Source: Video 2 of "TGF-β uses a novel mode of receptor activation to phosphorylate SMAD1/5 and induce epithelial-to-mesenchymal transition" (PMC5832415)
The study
The authors use cultured human and mouse cell lines, and the MDCKII epithelial line, to study how TGF-β signals through its receptors to SMAD proteins, and what this signalling does in cells.

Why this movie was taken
It follows a biosensor for the type I receptor ACVR1 in living cells. MDCKII cells stably express ACVR1-IPF, which is ACVR1 fused to a circularly permuted YFP and FKBP1A. It is designed so that FKBP1A bound to the inactive receptor keeps YFP dim, and its release on receptor activation lets YFP fluoresce. Grey shows this fluorescence. One panel; confocal, z-stacks every 15 min at 37°C, shown in the paper as maximum intensity projections. Cells are filmed for 1 h, then 2 ng/ml TGF-β is added and filming continues for 2.5 h; the label "TGF-beta" appears in the later part. Companion movies show medium alone and TGF-β plus the receptor inhibitor SB-431542. No scale bar or clock.

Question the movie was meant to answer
Does the biosensor's fluorescence level or distribution change after TGF-β is added, and if so when and where in the cells?

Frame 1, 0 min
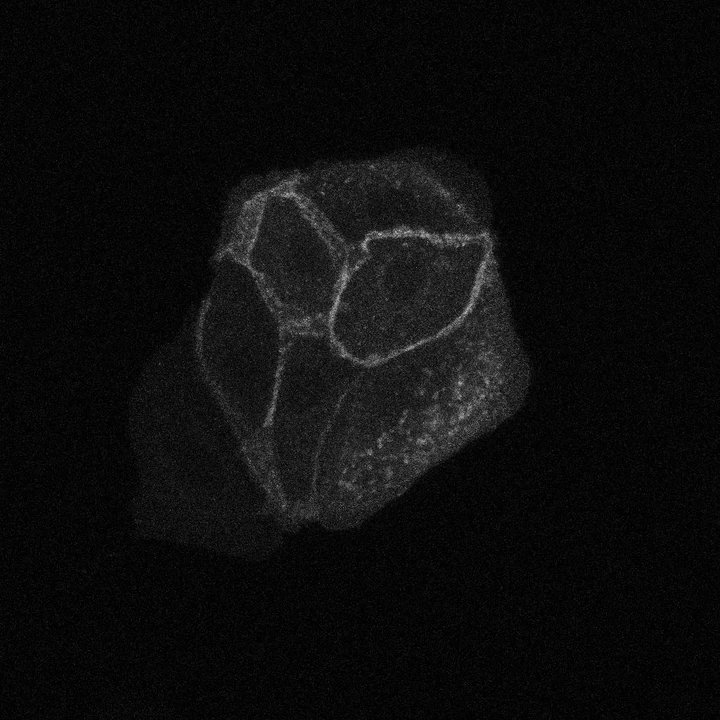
These MDCKII cells form a small epithelial island, and each carries a sensor version of ACVR1, a type I receptor kinase best known for BMP and activin-family signalling through SMAD1/5. In the resting receptor, FKBP1A sits on the juxtamembrane GS domain and keeps the kinase off. From other work, ligand brings type I and type II receptors together, the type II kinase phosphorylates the GS domain, and FKBP1A lets go. The sensor should turn that release into YFP fluorescence. The experiment asks whether TGF-β, whose classical type I receptor is TGFBR1, also activates ACVR1, and in which compartment.

No TGF-β has been added yet, so this is the baseline, and the sensor is dim but not dark. ACVR1-IPF lies mainly along cell–cell contacts, as expected for a receptor on lateral membranes; the broader bands are probably sloping membranes flattened by projection. One cell has an especially strong outline, while a cell at the island's margin holds many puncta, probably endosomes or secretory vesicles. Cell interiors are otherwise faint. This baseline could reflect incomplete quenching, low-level signalling or simply how much sensor each cell expresses, so brightness differences between cells cannot yet be read as differences in activation.

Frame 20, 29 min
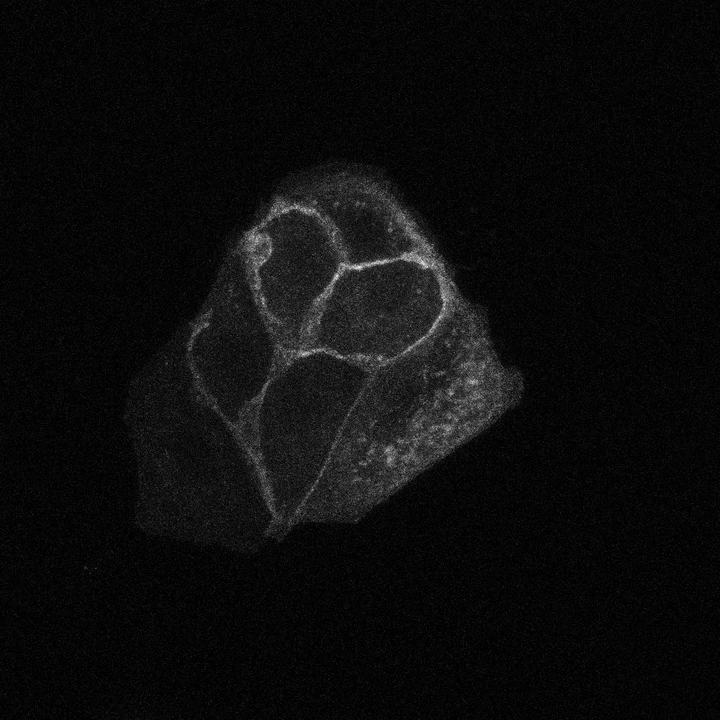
The island is remodelling without added ligand: its cells pull together and reshape while ACVR1-IPF stays on the same kinds of membrane. The area the cells cover falls by about 14% by 29 min. The margin beside the strongly outlined cell draws inward, mostly in the first 15 minutes, when it leaves fine threads, probably retraction fibres still stuck to the substrate. This is probably ordinary actomyosin-driven movement of a small MDCK island. The strongly outlined cell becomes more compact, and the cell below it broadens and its borders curve outward.

The contacts remain the main site of sensor signal, and the marginal cell keeps its puncta, which regroup between frames as trafficking vesicles would. Between two cells at the island's edge, a broad patch of sensor-bearing membrane narrows to a small rounded pocket, probably a membrane fold. Some contacts brighten clearly; the top cell's border with the strongly outlined cell gains about 40% at its crest. The island's total signal stays flat, so the sensor is being concentrated rather than lit up overall: a sloping border that becomes upright, or folds tighter than the microscope can resolve, gives a brighter line. Local brightness gains after TGF-β will therefore need to exceed this ligand-independent variation, or come with a rise in total signal.

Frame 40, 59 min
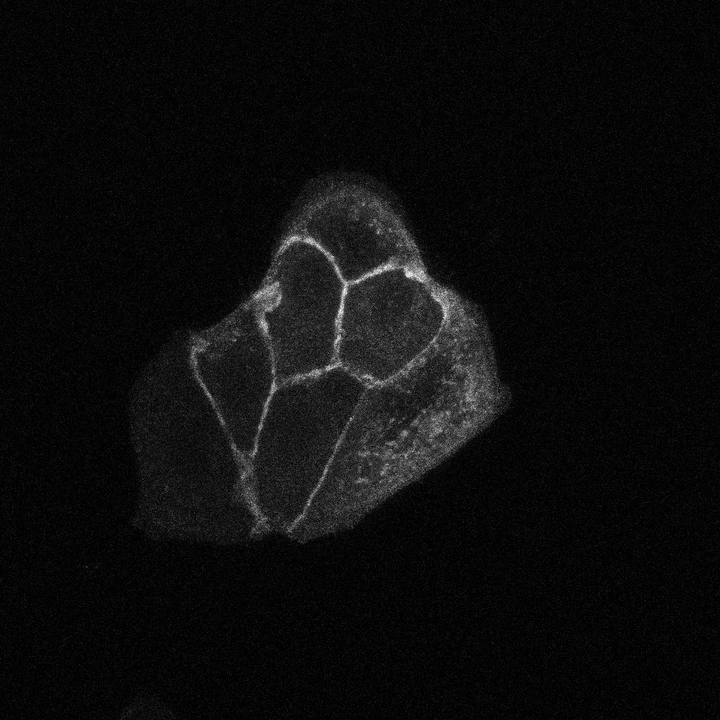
The island's cells pull their shared borders straighter and more upright, still without TGF-β, and ACVR1-IPF follows the changing membranes. The broad sensor bands between neighbours narrow by 44 min, especially between the two central cells. By 59 min the contacts around the lower and left-hand cells, curved at 29 min, run almost straight between well-defined three-cell junctions. This supports the earlier reading of the bands as sloping lateral membranes. Junctional actomyosin tension is a probable cause, and it could also draw in the island's free edge, which becomes concave beside the membrane pocket. The pocket persists throughout, so it is a fairly stable structure.

The brightest membranes gain about 20% between 29 and 59 min while the island's total signal rises only about 5%, so most of the sharpening is probably sensor concentrated into upright contacts and need not mean more FKBP1A release. The strongly outlined cell's border with the punctate cell becomes weaker and patchier, so there is no uniform rise. The punctate cell's vesicles spread along its outer margin, consistent with ongoing trafficking. Contact-dominated signal therefore precedes ligand addition, due at about 1 h.

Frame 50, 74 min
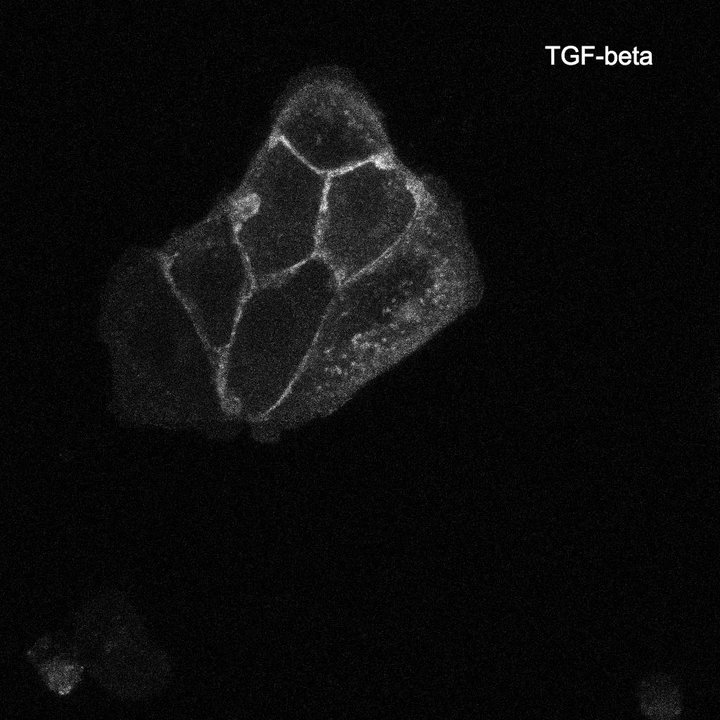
ACVR1-IPF shows no island-wide rise in its first minutes with TGF-β, at most about 15 min of exposure. Contacts stay the main site of signal, several of them slightly fainter or more diffuse, so FKBP1A release has not visibly increased there. From other work, receptors can phosphorylate SMADs this quickly, so the sensor may lag behind, or few ACVR1 molecules may be engaged yet.

The clearest sensor change is in the punctate cell, whose vesicles look coarser and more distinct in a band inside its outer margin. Receptor entering endosomes is one possibility, but vesicles regrouped here before ligand, and the whole field shifted when TGF-β was added, so a focus change could also sharpen them.

The cells keep remodelling: the top cell's arched border with its lower-left neighbour straightens, the lower cell's sides bow outward, and small rounded protrusions appear at the island's lower edge. Shifting junctional tension probably explains this without TGF-β.

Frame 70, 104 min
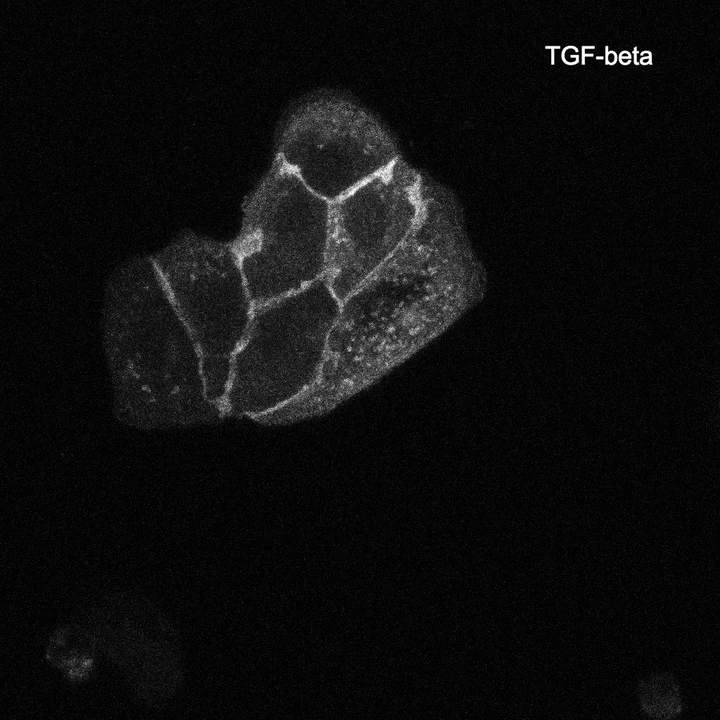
By 89–104 min, about 30–45 minutes into TGF-β, ACVR1-IPF signal rises on some membranes, the first change suggestive of a ligand response. The top cell's contact with its lower-right neighbour brightens by 89 min and thickens by 104 min, ending nearly 30% brighter than before ligand, along with membrane patches where contacts meet the island's edge. The top cell's body brightens too. The island's total signal, however, is only about 7% above its 59-min level, so the response, if it is one, is still small. The gains fit FKBP1A release at lateral membranes, but they are uneven, and membrane folding or compaction could contribute. The border between the two central cells broadens into a sloping, patchy band again: its crest dims, yet the signal summed across its width is higher than at 59 min, so geometry hides a gain there.

Puncta also become visible in the dim left-hand cell, while the punctate cell's vesicles spread inward from its outer margin. Internalised active receptor could explain this, but the sensor alone cannot separate newly unquenched receptor from receptor delivered by trafficking.

Remodelling continues: the free edge beside the membrane pocket notches more deeply, and the left cell's short contact with the lower cell opens as a narrow wedge, probably their neighbour's tip, extends between them.

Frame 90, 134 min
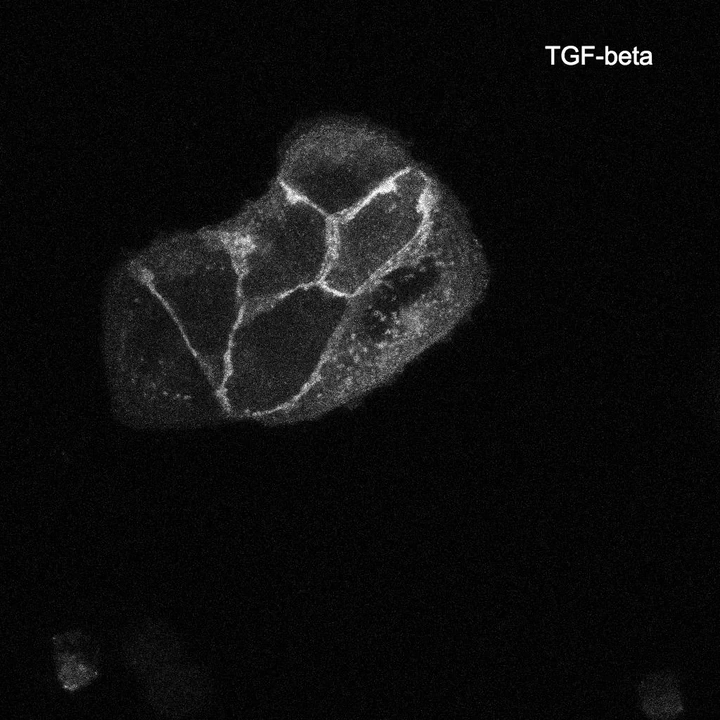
About 75 minutes into TGF-β, ACVR1-IPF signal is rising across the island as a whole, most clearly on the contacts around the strongly outlined cell. Total signal is about 16% above its pre-ligand level, although the cells cover less area than at 59 min, so spreading cannot explain it. The strongly outlined cell's short border with the lower cell lengthens by 119 min and brightens by 134 min, while its border with the other central cell changes from a patchy band to a more continuous one. The interiors of this cell and of the top cell are brighter too. Gradual FKBP1A release would fit, as would receptor delivery or thicker, more compact cells. The upper part of the lower cell's border with the punctate cell fades and blurs, so neighbouring contacts diverge.

The punctate cell's vesicles gather more around a dark area, probably its nucleus, with no clear overall increase, giving little support for a growing pool of active receptor in endosomes.

The island's edge advances and fills the notch. The membrane pocket is still rounded at 119 min, then spreads into a triangular patch, so it is less stable than I first judged. The wedge beside the left cell narrows to a point, and the top cell flattens, probably through shifting junctional tension and protrusion.

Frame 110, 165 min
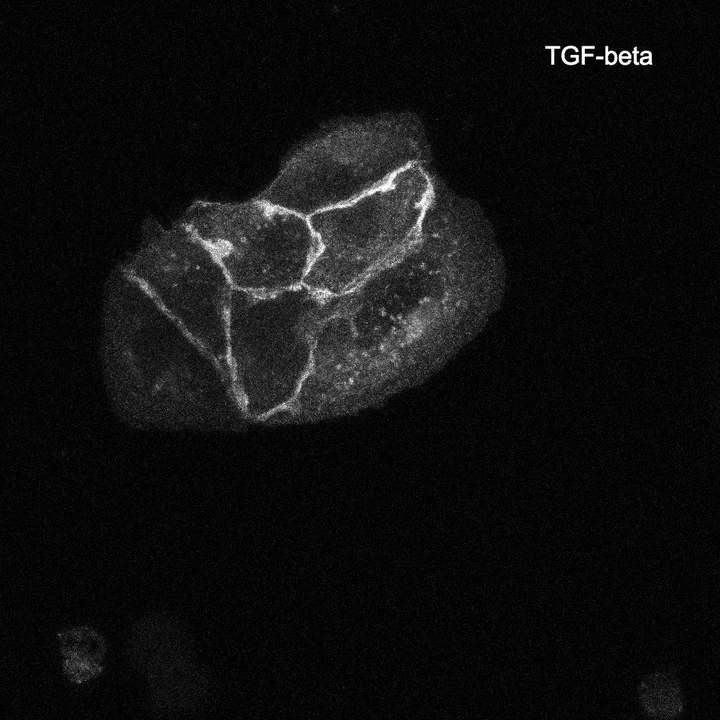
About 105 minutes into TGF-β, ACVR1-IPF signal strengthens further, with the island's total now about 30% above its pre-ligand level, and the gain is plain around both central cells. The other central cell gains brighter, more continuous borders by 165 min, including its contact with the lower cell and the one running to the island's free edge, where the membrane pocket condenses into a compact bright knot. Continuing FKBP1A release fits this. These borders also become sharper, and the cells are spreading again, so steeper membranes and a larger projected area probably contribute.

This central cell also acquires puncta, a few at 150 min and more by 165 min, some ring-like, and a few appear in the neighbour on the other side of the knot. They are probably endosomes carrying unquenched receptor, although the dim left-hand cell loses most of its puncta, so there is no island-wide vesicular rise.

The punctate cell spreads outward and its margin dims, perhaps because it thins. The lower cell narrows; its upper border with the punctate cell becomes diffuse, then a faint hooked membrane reaches toward the punctate cell's nucleus, probably a thin overlapping protrusion. Such remodelling shows that weaker signal there need not mean receptor inactivation.

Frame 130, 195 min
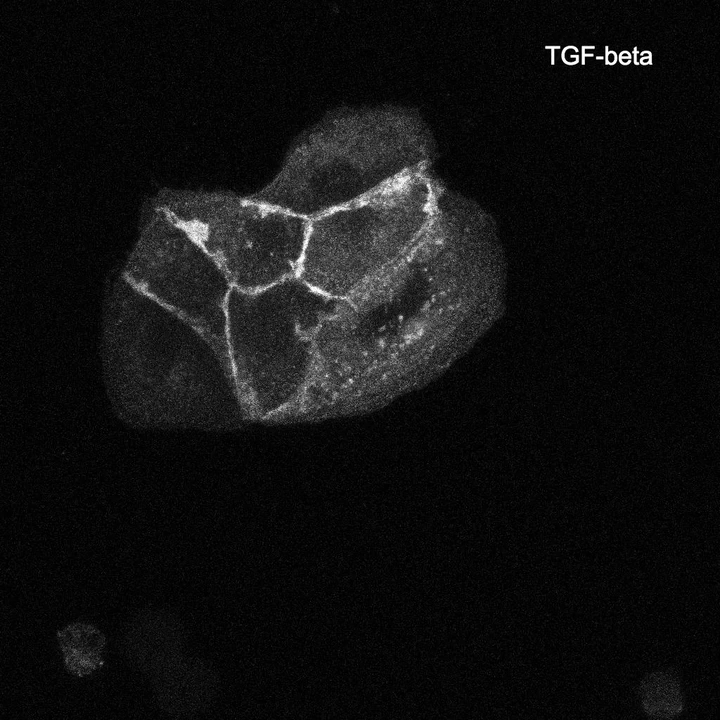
About 135 minutes into TGF-β, ACVR1-IPF signal keeps rising across the island, to about 40% above its pre-ligand total, while shifting between contacts. The border between the two central cells loses its kink by 180 min and is a bright, straight line by 195 min, about 40% brighter at its crest than before ligand, when the strongly outlined cell's short border with the lower cell also sharpens. The membrane knot grows larger and brighter. Cell interiors also rise slowly, most in the strongly outlined cell. Continued FKBP1A release would fit; straightening and folding could brighten individual borders but would not readily lift whole cells.

The punctate cell's borders go the other way. Its contact with the strongly outlined cell widens into a dim band, and its contact with the lower cell folds at 180 min, then turns ragged and faint, with frills reaching into the lower cell's area. These neighbours are probably overlapping, so their membranes slope, and the dimming need not mean inactivation.

The other central cell still holds puncta: they are distinct at 180 min, and fewer but present at 195 min. Its new vesicular pool therefore persists without growing steadily. The top cell and the upper left edge keep spreading outward.

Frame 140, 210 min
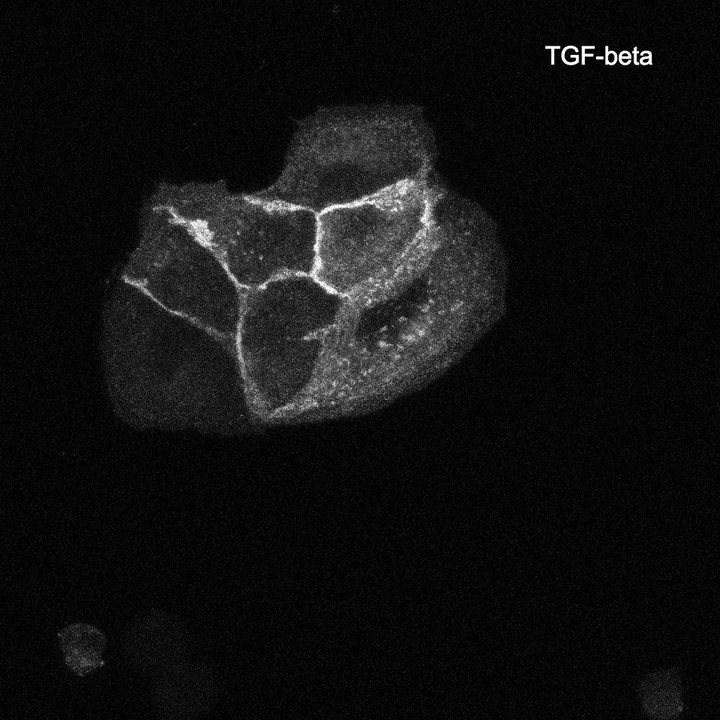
About 150 minutes into TGF-β, the slow rise of ACVR1-IPF reaches its highest level, about 44% above the pre-ligand total, and now stands out beyond the contacts in two adjoining cells. The strongly outlined cell's interior has nearly doubled since 59 min, mostly in gradual steps, so this is a sustained rise. The punctate cell brightens through much of its body in this last step, with more fine puncta between its nucleus and outer margin, though its outer margin is still dimmer than before ligand. The lower and left-hand cells have also gained, by roughly two-thirds, but remain less than half as bright inside as the strongly outlined cell. Such unequal changes make a uniform imaging gain unlikely, and cells with more sensor would show any activation most. FKBP1A release on apical or basal membranes and in vesicles would fit. So would receptor delivery or a change in cell height.

Several contacts around the central cells remain bright and become smoother. The lower cell rounds, its top border bowing upward, while the punctate cell's ragged frills give way to one pointed process extending over or under it. This supports overlap as the reason their border looked faint. The membrane knot becomes less compact, so its earlier brightening was probably partly folding.

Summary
ACVR1 is a type I receptor kinase held inactive by FKBP1A. In this sensor, FKBP1A release should unquench YFP, but brightness also depends on receptor amount and membrane geometry. Before TGF-β (0–59 min), ACVR1-IPF already marks lateral cell–cell contacts and vesicles in one marginal cell. The MDCKII island contracts by about 20% and its sloping membranes sharpen into narrow, brighter contacts, while total signal rises by only about 5%. At 74 min, soon after ligand addition, there is no general rise. From 89 min the top cell's contact with one central cell strengthens, and the island's total signal then climbs at every time point, to about 7% above its 59-min level at 104 min, 30% at 165 min and 44% at 210 min. Bright contacts come to surround both central cells, puncta appear in one of them from 150 min and persist, and cell interiors brighten gradually, most in the strongly outlined cell. The punctate cell's borders spread and dim at 180–195 min, probably by overlapping neighbours. Cells keep protruding and rearranging before and after ligand, so the movie does not tie this movement to TGF-β.

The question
Yes for the sensor's level; the cause is less certain. ACVR1-IPF fluorescence rises after TGF-β, slowly and without a plateau until the last time points: first at some lateral contacts about 30 minutes after addition (89 min), across the island by about 75 minutes (134 min), and highest at 210 min. It stays strongest on lateral contacts but also rises inside cells; the vesicular gain is local. Up to 134 min the cells cover less area than before ligand, so spreading cannot explain the early rise, although it probably adds to the later one. Companion islands also drift upward, by about 20% in total signal between 59 and 210 min with medium alone or with TGF-β plus SB-431542, a TGFBR1/ACVR1B/ACVR1C inhibitor. The gain here is about twice that, and the brightest membranes gain 38%, against 3% with medium and 19% with inhibitor. This fits delayed, TGFBR1-dependent FKBP1A release from ACVR1. These are single islands with different cells, and folding, overlap or receptor delivery could add signal, so quantification over many cells is needed.

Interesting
1. Contacts brighten before ligand (0–59 min) without much change in total signal. Steeper membranes or receptor gathering at contacts could do this; basal signalling is less likely to be the main cause. I am confident of the change, less so of its cause. A constitutively fluorescent ACVR1 and a membrane dye, measured in three dimensions, would separate sensor activation from receptor amount and geometry.

2. Bright patches form where contacts meet the island's free edge (74–210 min), including a knot that changes shape. They could be membrane folds or sites where receptor gathers. I am confident they exist, but folding is at least as likely. Co-imaging E-cadherin, actin and a membrane marker, then perturbing myosin, would test this.

3. Responses differ between neighbours: from 59 to 210 min the strongly outlined cell's interior nearly doubles, the dim lower and left-hand cells gain about two-thirds from a low start, and the punctate cell's outer margin ends dimmer. Sensor expression, cell thickness, polarity or ligand access could differ; in polarised MDCK-I layers TGF-β can signal from the apical side, whereas BMP4 acts only basolaterally (PMC3652834). I am fairly sure of the difference, not its origin. Normalising to a co-expressed reference, imaging SMAD1/5 activity and comparing TGF-β access from apical and basolateral sides would help.

